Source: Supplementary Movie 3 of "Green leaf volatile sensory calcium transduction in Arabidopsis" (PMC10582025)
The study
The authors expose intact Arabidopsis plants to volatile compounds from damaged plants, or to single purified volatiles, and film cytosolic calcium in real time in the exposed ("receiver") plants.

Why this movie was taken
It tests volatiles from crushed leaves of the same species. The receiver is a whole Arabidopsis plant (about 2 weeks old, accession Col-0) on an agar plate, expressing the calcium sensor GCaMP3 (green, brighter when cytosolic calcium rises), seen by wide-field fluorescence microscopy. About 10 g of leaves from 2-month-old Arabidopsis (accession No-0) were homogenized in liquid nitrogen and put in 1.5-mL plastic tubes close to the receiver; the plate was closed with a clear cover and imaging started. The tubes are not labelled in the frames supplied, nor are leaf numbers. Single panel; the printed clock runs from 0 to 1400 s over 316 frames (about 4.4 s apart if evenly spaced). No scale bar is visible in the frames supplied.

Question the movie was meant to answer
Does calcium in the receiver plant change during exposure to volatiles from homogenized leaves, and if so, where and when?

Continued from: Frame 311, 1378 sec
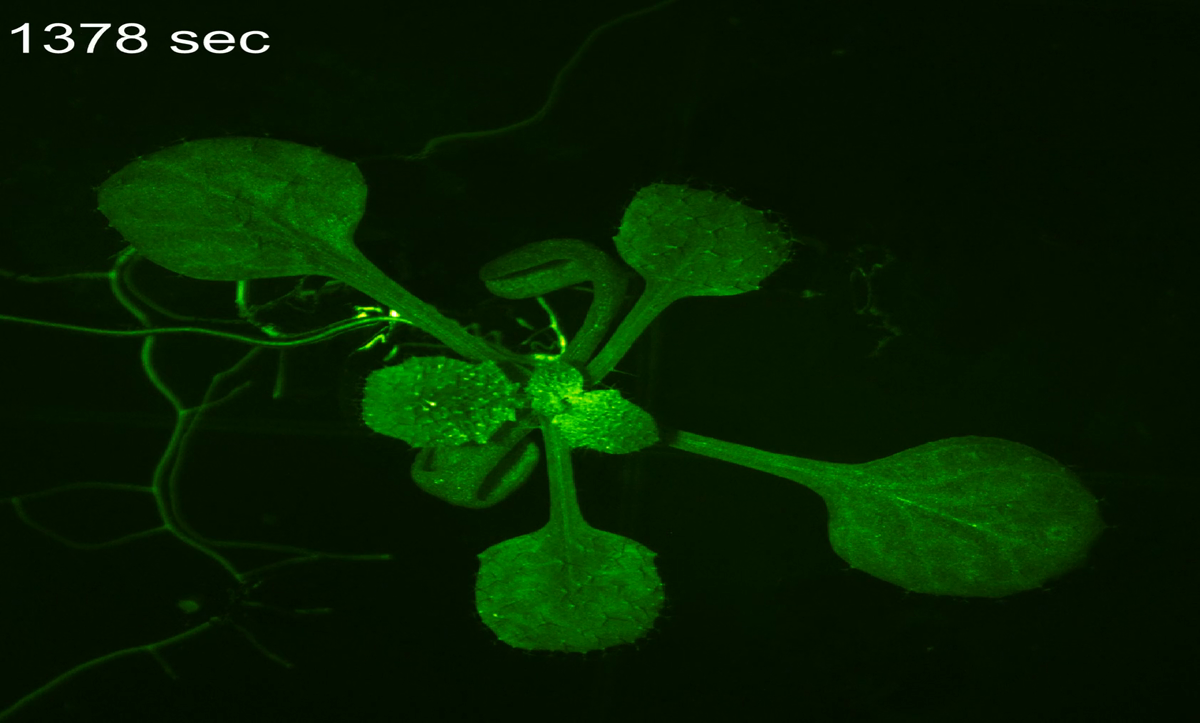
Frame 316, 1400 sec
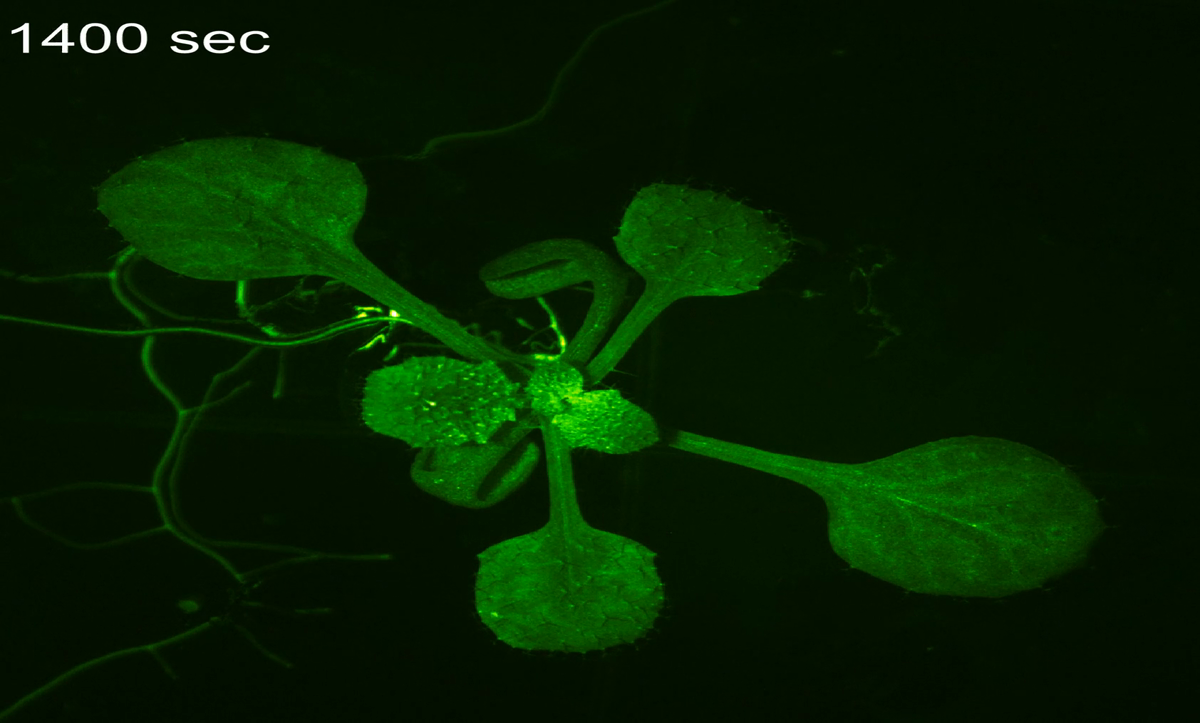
The leaves continue a slow recovery over these last 22 seconds, while one small cell group is still firing. A compact GCaMP3 focus just inside the outer margin of the lower intermediate leaf keeps brightening and enlarging from its start near 1373 seconds and has not faded by 1400. The faint ring in the later-responding large leaf blends further into the blade, leaving its centre slightly darker. A weak brighter patch persists near the petiole end of the first-responding large leaf. Some cells there are probably still clearing calcium or being restimulated.

Across the movie, calcium did rise during exposure, with faint local onset after about five to six minutes and a clear rise by about seven, in patches that started at different times in different leaves. The expanded blades end still well above their starting level, by about 45-50% in the large leaves, and the youngest tissue has not begun to recover. Petioles brightened slowly without a visible wave, and roots changed little. This fits airborne compounds reaching leaf cells separately, probably with short-range relay in places. The movie alone cannot identify the active volatile, prove its entry route or, without an unexposed control, exclude other causes.

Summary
Resting leaf cells keep cytosolic calcium low by pumping it into stores and the cell wall space. When channels open, calcium enters and GCaMP3 brightens. In this intact plant, little changed for about five minutes. By 354 s, faint streaks lay along one margin of a large leaf and the outer half of a hairy young leaf was slightly brighter; both then rose clearly between about 380 and 450 s. A curled cotyledon joined from about 500 s, the opposite large leaf and the lower intermediate leaf between about 530 and 710 s, and the upper intermediate leaf from about 740 s. By 844 s the blades were mottled, with bright areas around dim islands. The islands then filled as early cells recovered. Average signal peaked near 970 s in the later large leaf and near 1110 s in the first, about 70-75% above the start, and was still about 45% above it at 1400 s. Small foci appeared until the end, and the youngest tissue did not recover. Petioles brightened slowly, mostly by 20-40%, without a front; roots gained about 10%. The delay and separate starts fit airborne compounds reaching each leaf independently, possibly through stomata, with continuing supply and uneven sensitivity spreading the response over minutes.

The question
Partly answered. Calcium clearly changed during exposure: the blades are dim at 0 s, faintly streaked in one leaf at 354 s, strongly patterned at 844 s, and smoother but still raised at 1400 s. The rises began in one large leaf and a neighbouring young leaf, faintly by about 300-354 s and clearly by 400-450 s, and reached the other leaves over the next five minutes, without a visible wave through petioles or roots. Timing and location are therefore clear, but the cause is not. This is one plant without an unexposed control or pre-exposure baseline. In the same paper's Movie 7, leaves separated from a leaf treated with a purified green leaf volatile stayed within about 3% of their start for 22 minutes, so imaging alone need not brighten leaves, but that was another plant and treatment. The movie alone cannot prove that the volatiles caused the rises, identify an active compound or show how it entered.

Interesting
First, compact foci in the small young leaf (from 796 s), lower intermediate leaf (from 1022 s) and later-responding large leaf (from 1290 s) brightened within seconds and then opened into rings, the last two leaving a darker centre; a focus beside a hair in the hairy leaf widened too. This could mean short-range relay or diffusion of a compound from one stressed or damaged cell. In other work, flicking a hair sends calcium waves outward in circles (PMC8904797), and amino acids leaking from wounds diffuse and drive local waves (PMC9586480). The outward spread is clear, its cause a guess; faster cellular imaging with glutamate-receptor mutants, hairless plants and a dye for dead cells could test it.

Second, bright streaks surrounded dim islands at 844 s. Vein-bounded air spaces or patchy stomatal opening might set where volatiles enter. The pattern is clear, but its cause is a guess. Mapping veins and stomatal apertures onto the calcium signal, and closing stomata with abscisic acid, would test this.

Third, the expanded blades passed a peak, but the youngest leaf's base stayed high and the petioles kept brightening almost to the end. Tissue age, local exposure or slow spread from the blades may explain this. The difference is measurable, but its explanation is uncertain; rotating plants relative to the source and using a ratiometric calcium sensor would separate exposure, sensor level and true calcium.

